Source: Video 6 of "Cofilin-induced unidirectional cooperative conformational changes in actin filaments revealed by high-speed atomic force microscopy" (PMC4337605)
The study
The authors image purified rabbit skeletal muscle actin filaments lying on a positively charged lipid bilayer on mica, add purified human cofilin 1 (an actin-binding protein), and follow filament structure in real time. There are no cells.

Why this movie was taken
It is one of a set of examples used to examine filament integrity in the presence of cofilin. The buffer is F buffer (pH 6.8) with 1 mM ADP and 40 nM cofilin. Nothing is fluorescently labelled: colour shows surface height, dark low and bright high, over 0–12 nm. The bright peaks along a filament are near the crossover points of its two strands; the authors measure peak height and spacing to judge where cofilin is bound. Single panel. Imaged at 2 frames/s (0.5 s per frame), 145 frames, so about 72 s if no frames are missing. Lateral scale is not stated for the video. Arrowheads are the authors' annotations; white ones mark cofilin clusters.

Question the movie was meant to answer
Do the filaments stay intact in cofilin, and if anything changes, when and where relative to cofilin-bound stretches?

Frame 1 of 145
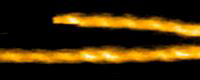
Two purified actin filaments lie on a positively charged lipid bilayer, which holds them loosely enough for cofilin to bind and for their structure to change. Each filament is two strands of actin subunits wound around each other, and the strands cross roughly every 36 nm in bare actin, giving the row of height peaks. From other work, cofilin binds between neighbouring subunits along a strand, prefers ADP-actin, and binds cooperatively, so it gathers in clusters. A cluster makes the filament thicker and overtwists it, bringing crossovers to about 27 nm apart. Mismatched twist and stiffness where a cluster meets bare actin are thought to concentrate stress, so the experiment asks whether filaments break, and whether they break inside clusters, at their edges or elsewhere.

At the start, both filaments are continuous within the field. One crosses it entirely; the other has a free end, whose polarity cannot be read here. The crossing filament has two adjacent tall peaks, spaced closer than its own lower crossovers by about a quarter. That combination suggests a small cofilin cluster is already bound. A single tall peak farther along the same filament lies just as close to the low crossover before it, so overtwist, and probably some cofilin, is present there too. The tall peak near the free end has only its height as evidence. The remaining stretches look mostly bare.

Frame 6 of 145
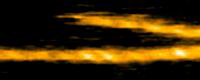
The free-ended filament is losing its hold on the bilayer at its tip and has begun to swing, while the crossing filament stays anchored and intact. For the first half second the tip is steady; from about 1 s it breaks into thin streaks that shift sideways from frame to frame. That is what a flexible end gives when it moves between scan lines, so the momentary forked look should not be read as the two strands separating. The streaks still reach about as far as the original tip, so there is no clear severing or subunit loss. The tall peak near this end is no longer resolved, but motion alone could hide it, leaving cofilin release undecided. Weak electrostatic attachment, perhaps with nudges from the probe, probably explains the loosening.

On the crossing filament, the paired tall peaks keep their place and short spacing over 2.5 s, which supports a stably bound cofilin cluster. No break has appeared beside it.

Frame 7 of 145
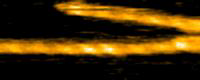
The free end has come through its half second of motion intact, and it is now held still enough for the probe to resolve it as a blunt tip reaching as far along its axis as before. That argues against subunit loss or severing there. A tall peak is visible again near the tip, so its disappearance at 2.5 s was probably motion blur rather than cofilin release; whether cofilin makes it tall is still unproven. The peak appears twice across a thin dark line, most simply because the end jumped between scan lines, so it is not good evidence that the strands have parted. The tip is probably alternating between loose and brief contact with the bilayer.

The crossing filament keeps its paired tall peaks at the same short spacing, with the third tall peak also in place, so the likely cofilin cluster persists and its flanks remain unbroken. Both filaments shifted together, which is mostly drift rather than filament movement.

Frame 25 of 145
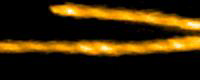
Both filaments stay intact through these 9 s, and the free end settles back onto the bilayer. At about 9 s its tip again opens into thin lines around a dark gap, but by 10.5 s it is a single blunt end with one tall peak, reaching as far along its axis as before. Such quick recovery fits an end moving between scan lines better than strands separating and rejoining. The return of that peak at the same distance from the tip makes a structural feature likely, possibly a few bound cofilins.

On the crossing filament, the paired peaks flicker in height but keep their short spacing, and the isolated tall peak farther along also persists. The likely cluster therefore neither spreads nor dissociates detectably, and its boundaries hold. A newly prominent peak on the free-ended filament, where it leaves the field, could mark cofilin binding, but drift at the field edge and height flicker leave this open. If cofilin strains these boundaries, the strain has not yet caused severing.

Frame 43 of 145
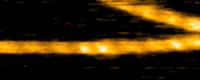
The free-ended filament is swinging more widely, probably because more of its length has lost its hold on the bilayer, pivoting near where it approaches its neighbour. Its tip stays in view until about 17.5 s, leaves the field at 18 s, is back by 18.5 s and is out again by 21 s, so its absence now is not evidence of shortening. At 19.5 s the tip still carries its tall peak at about the same distance from the end.

From 19.5 to 20.5 s this filament shows a narrow gap and sideways step beside the tall peak near the field edge, a possible cofilin site. The gap keeps its place for a full second, with full-width filament on both sides at first, so a single jump between scan lines does not easily explain it; repeated swinging about that point or a weakened, hinge-like joint are both possible. By 21 s the filament is continuous there, so lasting severing is not shown.

The crossing filament keeps its paired, closely spaced peaks and its separate tall peak. Its probable cofilin cluster therefore stays bound without visible growth, and its flanks are unbroken.

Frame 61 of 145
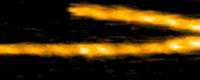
The free-ended filament is still pivoting on a loosely held length, and it has kept its end. Its tip shows as a thin, motion-blurred streak at 22.5 s, lies beyond the field at the moments seen from 24 to 28.5 s, and is back as a blunt end by 30 s. A long stretch still projects beyond the pivot, which argues against severing while it was out of view. The suspected hinge near the field edge shows no new gap as the filament swings, so no lasting break formed there; whether the earlier gap was motion or a joint that realigned remains open. The tip's tall peak is not distinct at 30 s, but one moment cannot separate cofilin release from height flicker.

The crossing filament keeps its paired peaks close together, so the probable cluster neither grows nor leaves. Its separate tall peak now often has a high neighbour at similarly short spacing, a possible second cluster, though the field edge limits that reading. No boundary has broken by 30 s.

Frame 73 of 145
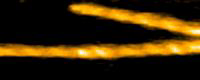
The free-ended filament has calmed: over these 6 s its wide swing narrows to small sideways jitter, probably because more of its length is touching the bilayer again. Its tip is in view at every moment seen from 30 to 36 s and keeps nearly the same reach from the pivot, so no subunit loss or severing is detectable. The tip's former tall peak returns only as a faint rise around 33 to 35 s, leaving partial cofilin release and height flicker both possible. Two tall peaks farther along this filament at 30 s fade by 31 s, too briefly to count as cofilin binding, whereas the one at the field edge persists, making a stable feature there more likely.

On the crossing filament, the paired peaks dim together at 32 s, then recover at the same short spacing, which favours flicker over cofilin loss. The possible second cluster near the edge also persists. Both sites have unbroken visible flanks, so any boundary strain has not yet severed the filament.

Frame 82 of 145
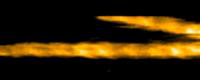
The free-ended filament is coming loose again, after staying whole until 40 s. Its tip keeps nearly its earlier reach, with a brief doubled outline at 39 s that is single again by 39.5 s. At 40.5 s it looks shorter, but its upper side is cut off straight along a scan line, and a split outline appears by the field-edge peak. A swing partway through the scan, involving the filament as far as its pivot, explains this better than severing. Until the tip is seen again, a break cannot be excluded.

The crossing filament shows a new disturbance far from its paired peaks, intact at 39 s: at 39.5 and 40 s its opposite end, at the field edge, is kinked and offset sideways, then looks continuous at 40.5 s. Because an intact filament is stiff over tens of nanometres, so short a kink could mark an incipient break, though loosened attachment and motion during the scan remain possible; this stretch looks bare. The paired peaks dim but keep their short spacing, and the possible second cluster persists, so cofilin probably remains bound with no break at the visible flanks.

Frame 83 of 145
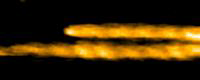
The free-ended filament did not sever at 40.5 s. By 41 s it is one continuous rod ending in a blunt tip, extending well beyond the earlier cut-off point. Half a second is too short for a lost piece to plausibly diffuse back and re-anneal in line, so a swing during the scan explains the apparent shortening. The filament now lies straight beside its neighbour, probably recaptured by the bilayer. A tall peak sits almost at its very end; whether this is the earlier near-tip peak, and whether cofilin makes it tall, is unclear. The split outline by the field-edge peak has largely closed, again favouring motion over strand separation.

The crossing filament's paired peaks brighten again at the same short spacing, so the probable cofilin cluster is still bound. Its far, apparently bare end tapers more at the field edge but remains continuous, which fits loosened attachment; a developing break there cannot be excluded.

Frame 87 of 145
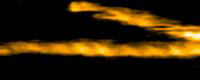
The crossing filament probably has a real weak point in its far, bare-looking stretch, where the two sides are offset sideways at 41.5 and 42 s and a narrow gap separates them at 42.5 s. This recurs where the filament was kinked at 40 s, so a single mid-scan jump explains it less well than before. The step is as wide as the filament itself yet only about 10 nm long, too abrupt for an intact, stiff filament to bend, so the two sides are probably already parted or joined by a very weak hinge. By 43 s the stretch is continuous again, if slightly wavy, so ends that realign remain possible and durable severing is not shown. The site lies about three and a half pair-spacings from the probable cofilin cluster, so it is not at that cluster's visible edge. The paired peaks keep their short spacing, and their flanks hold.

The free-ended filament stays beside its neighbour until 42.5 s, then swings away within half a second, bending next to its field-edge peak. Its reach is preserved, so the doubled outlines suggest motion rather than strand separation.

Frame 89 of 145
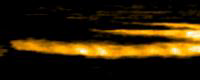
The crossing filament has probably severed in its far, bare-looking stretch, where it was already kinking. At 43.5 s its two pieces end separately, offset sideways and overlapping slightly along the axis. By 44 s a clear gap lies between them, and the short stub has receded toward the field edge. Two successive separations at the same site favour a break over another mid-scan jump, so the gap at 42.5 s may have been its onset rather than just motion, though re-joining could still overturn this.

The new end lies nearly four pair-spacings, perhaps 100 nm, from the probable cofilin cluster, whose bright paired peaks persist with intact flanks. Twist strain reaching into bare actin, sparse unseen cofilin, a cluster beyond the field edge, or surface and probe forces could each explain a break there.

The free-ended filament again breaks into streaks, so its apparent shortening is probably swinging; severing cannot be judged.

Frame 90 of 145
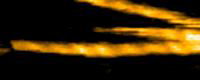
The crossing filament's break now looks firmer: its new end stays blunt and in the same place at 44.5 s, still separated from the faint stub by a narrow dark line. The stub has come back almost to contact but remains offset sideways, so the pieces have not visibly rejoined. An end that neither recedes nor frays suggests no detectable subunit loss over half a second, with the bilayer probably holding the long piece while the short one moves. The paired peaks dim slightly but keep their spacing, so the probable cofilin cluster remains bound well away from the break, its flanks intact.

The free-ended filament was not severed by its apparent shortening at 44 s: a long, full-width arm now reaches out of the field. A second, tapering arm beside the neighbour is probably the same filament caught twice as it swung during the scan. Separated strands should look thinner, and the outer arm does not. Both arms meet near the field-edge peak, again marking the pivot.

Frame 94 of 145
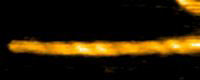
The crossing filament has severed in its bare-looking stretch: the stub moves against the new end at 45 and 45.5 s without joining it, is gone by 46 s, and leaves a clean, blunt end at 46.5 s. The stub probably lost its hold on the bilayer and drifted off. The streaks at the new end at 45 and 46 s look like a loose tip moving during the scan, since the end then returns to the same place, with no detectable subunit loss over 2 s. The paired peaks keep their short spacing, so the probable cofilin cluster stays bound, still nearly four pair-spacings from the break. The possible second cluster also persists, with unbroken visible flanks.

The free-ended filament is peeling away from its neighbour. Even its field-edge peak has lifted clear by 45 s, so that peak is no longer the pivot, which must now lie outside the field. By 46.5 s only a corner of the filament remains in view, after a mid-swing jump at 46 s, so severing there cannot be judged.

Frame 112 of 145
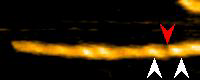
The crossing filament gains cofilin beside its tall peak near the field edge, then begins to fail between the two. The low crossover next to that peak rises between 48.5 and 50 s to the height of the paired peaks and stays high, so cofilin has probably bound there. The half helix between them was already overtwisted: with bare crossovers 36 nm apart its length was about 26 nm, as short as the pair's. In related work the bare half helix on a cluster's pointed-end side is the shortened one, and cofilin is added preferentially on that side [PMC11296705], so this is probably an existing cluster growing toward the pointed end.

The authors put cluster marks on both peaks and a severing mark between them from 49.5 s. In their companion movies this kind of mark denotes severing inside a cluster, so they appear to treat the marked peaks as one cofilin-bound stretch. The spacing widens to about 31 nm after 50 s, and a narrow crosswise notch appears at 53 s, fades, and returns from 54.5 s with slight sideways offset. That could be an incipient break within the cluster, though height cannot show whether every site between the peaks carries cofilin. Both peaks dim at 54 s, but so do the paired peaks, which favours flicker over release.

The end left by the first break changes shape without clear shortening. The other filament remains mostly out of view, so its integrity cannot be judged.

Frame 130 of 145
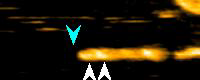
The crossing filament severs twice more, first between the two marked peaks and then beside the paired peaks. The notch between the marked peaks was an incipient break: it is still bridged at 57 s but open at 57.5 s. The gap, roughly 12 to 18 nm wide, persists to 64.5 s, so the faint links across it are probably end motion rather than rejoining. One new end lies roughly 10 nm from a marked peak, the other about 20 nm from its own. The authors' mark classes this as severing inside a cluster, and the short original spacing supports overtwist there, but height cannot exclude a small bare patch between the peaks.

From 60 s the authors mark the paired peaks too, supporting the earlier cluster assignment, and place a different severing mark just outside them. In companion movies that mark denotes a break in the bare half helix next to a cluster. The bare-looking arm shows a doubled edge at 63 s, is still whole at 64 s and is gone at 64.5 s, leaving a blunt end about 10 nm outside the pair. Loss of about 90 nm within half a second is far too fast for ordinary subunit loss, so the arm was probably cut and drifted off. The half helix that broke, at about 30 nm, was already shorter than bare ones, consistent with overtwist straining actin beside the cluster; surface or probe forces may help. The pair itself stays intact.

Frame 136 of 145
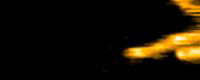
The break between the two marked peaks is now confirmed: within half a second the piece carrying the paired-peak cofilin cluster leaves its place on the bilayer, while the rest of the crossing filament stays put with a blunt end. About 110 nm disappears between 64.5 and 65 s, far too fast for subunit loss, so the cut piece probably lost its weak hold, perhaps producing the streaks at 65 s. Its cluster looked intact when last seen. The remaining piece neither shortens visibly nor loses its closely spaced high peaks near the field edge, so cofilin probably stays bound there.

From 65.5 s another filament occupies the vacated space, with a tall peak close to its tip. The filament in the corner of the field keeps its place throughout, so if that is the free-ended filament, the newcomer is not its return. At 67.5 s the newcomer's peaks run tall, low, tall from its tip, much like the cut piece read from its severed end, so a turned and re-landed piece is a reasonable guess, though another filament remains possible. It streaks and appears divided at 66.5 and 67 s, but is one bent rod by 67.5 s, separate from the blunt end beside it. This is motion, not regrowth or re-annealing.

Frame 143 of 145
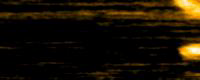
The bent filament beside the cut end leaves as abruptly as it arrived, while the remaining piece of the crossing filament keeps its end. The visitor stays whole to 69 s, its tip doubling at 68 and 69 s but single in between, which is the motion pattern seen before. By 70 s its whole visible length is gone, too fast for subunit loss. It probably swung away or detached, but a break beyond the field edge cannot be excluded. The separate filament crossing the corner stayed put while the visitor was present and after it left, so the two are probably different filaments.

The crossing filament's blunt end hardly moves from 67.5 to 71 s, with a tall peak just behind it, so bound cofilin there is plausible and no subunit loss is detectable. The long streaks at 70.5 and 71 s could be loose filament moving between scan lines or unstable probe tracking; they do not show regrowth.

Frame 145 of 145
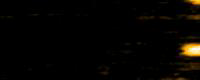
The surviving piece of the crossing filament stays cut but otherwise stable: its blunt end and the tall peak behind it persist to 72 s. The tip's slight retreat in the last half second, about 5 nm, is within the range of earlier tip movement, so it is not evidence of subunit loss. The corner filament is less firmly held than it seemed, because most of it leaves view between 71.5 and 72 s while the cut end beside it barely moves. That suggests swinging or peeling rather than drift. The streaks fade by 72 s without leaving a new filament, which fits passing motion or unstable tracking, not regrowth.

Overall, the crossing filament broke at three kinds of place: first in bare-looking actin about 95 nm from a visible cluster, then between two peaks the authors mark as cofilin-bound and class as inside a cluster, and last in the overtwisted half helix just outside the paired peaks. Severing is therefore not confined to one kind of cluster boundary. Strain from cofilin's overtwist can explain the last two; without a cofilin-free comparison in this movie, surface or probe forces remain possible contributors, above all for the first.

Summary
Two purified actin filaments lie on a bilayer that holds them loosely while cofilin binds. Cofilin thickens and overtwists actin, so clusters show as tall, closely spaced crossover peaks beside bare, normally twisted stretches. On the crossing filament, one such pair is present from the start and keeps its short spacing for about a minute without clear growth. The filament's distant, bare-looking stretch kinks from 39.5 s, shows a gap at 42.5 s and separates at 43.5–44 s; the stub is gone by 46 s. Nearer the opposite field edge, the low crossover beside a tall peak becomes tall at 48.5–50 s, probably as cofilin binds to an already overtwisted half helix. Between these two marked peaks a notch appears at 53 s and opens at 57.5 s. The arm beyond the pair, about 90 nm, disappears between 64 and 64.5 s, and the roughly 110 nm piece carrying the pair leaves by 65 s. A blunt end with a tall peak remains to 72 s. The free-ended filament mainly swings and peels away, so its integrity cannot be followed throughout.

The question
Largely answered for the crossing filament, which breaks three times. The break between the two marked peaks (notch frame 107, open frame 116, piece gone frame 131) is marked by the authors as severing inside a cluster; its half helix was as short as the paired peaks' before it failed, which supports that, although height cannot prove unbroken cofilin coverage between the peaks. The break just outside the paired peaks (frames 129–130) carries their mark for the bare half helix next to a cluster; it is inferred from sudden loss of the arm and its blunt remaining end. The first break (frames 80–93) carries no mark and lies about 95 nm from the nearest visible cluster, more than one half helix away. So breaks occur inside, beside and away from visible clusters, while the paired-peak cluster itself is not seen to break. Sparse cofilin cannot be seen, and surface or probe forces may contribute. In the paper's cofilin-free sequence (Video 11, ATP buffer) the long filaments stay whole in the sampled frames although short ones move about, which argues against imaging alone as the cause, but conditions differ.

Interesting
1. The first break is far from visible cofilin. Twist strain may travel through bare actin, or a few unseen cofilins or an existing defect may have weakened the site. The distance is fairly sure, the cause is not. Compare break positions with and without cofilin in the same ADP buffer, at several probe forces, and with single-molecule labelled cofilin.

2. Severing seems to have a weakened stage: kinking precedes the first gap by about 3 s and clear separation by about 4 s, and a notch precedes the second break by about 4.5 s. Contacts may fail stepwise. Confidence is moderate, because motion can mimic notches. Faster imaging on firmer and looser bilayers could measure how often notches heal or progress.

3. Both clusters have a shortened half helix on the same side. On one, cofilin then binds there and the filament breaks there about 8 s later; on the other, the shortened half helix stays bare-looking and breaks. In related work shortened half helices lie on the pointed-end side [PMC11296705], and severing is easier at that edge [PMC7961102]. The shortened half helix may thus be both where clusters grow and where filaments fail. Polarity was not measured here, so this is a guess from two events; mark polarity with myosin S1 and score break side across many filaments.

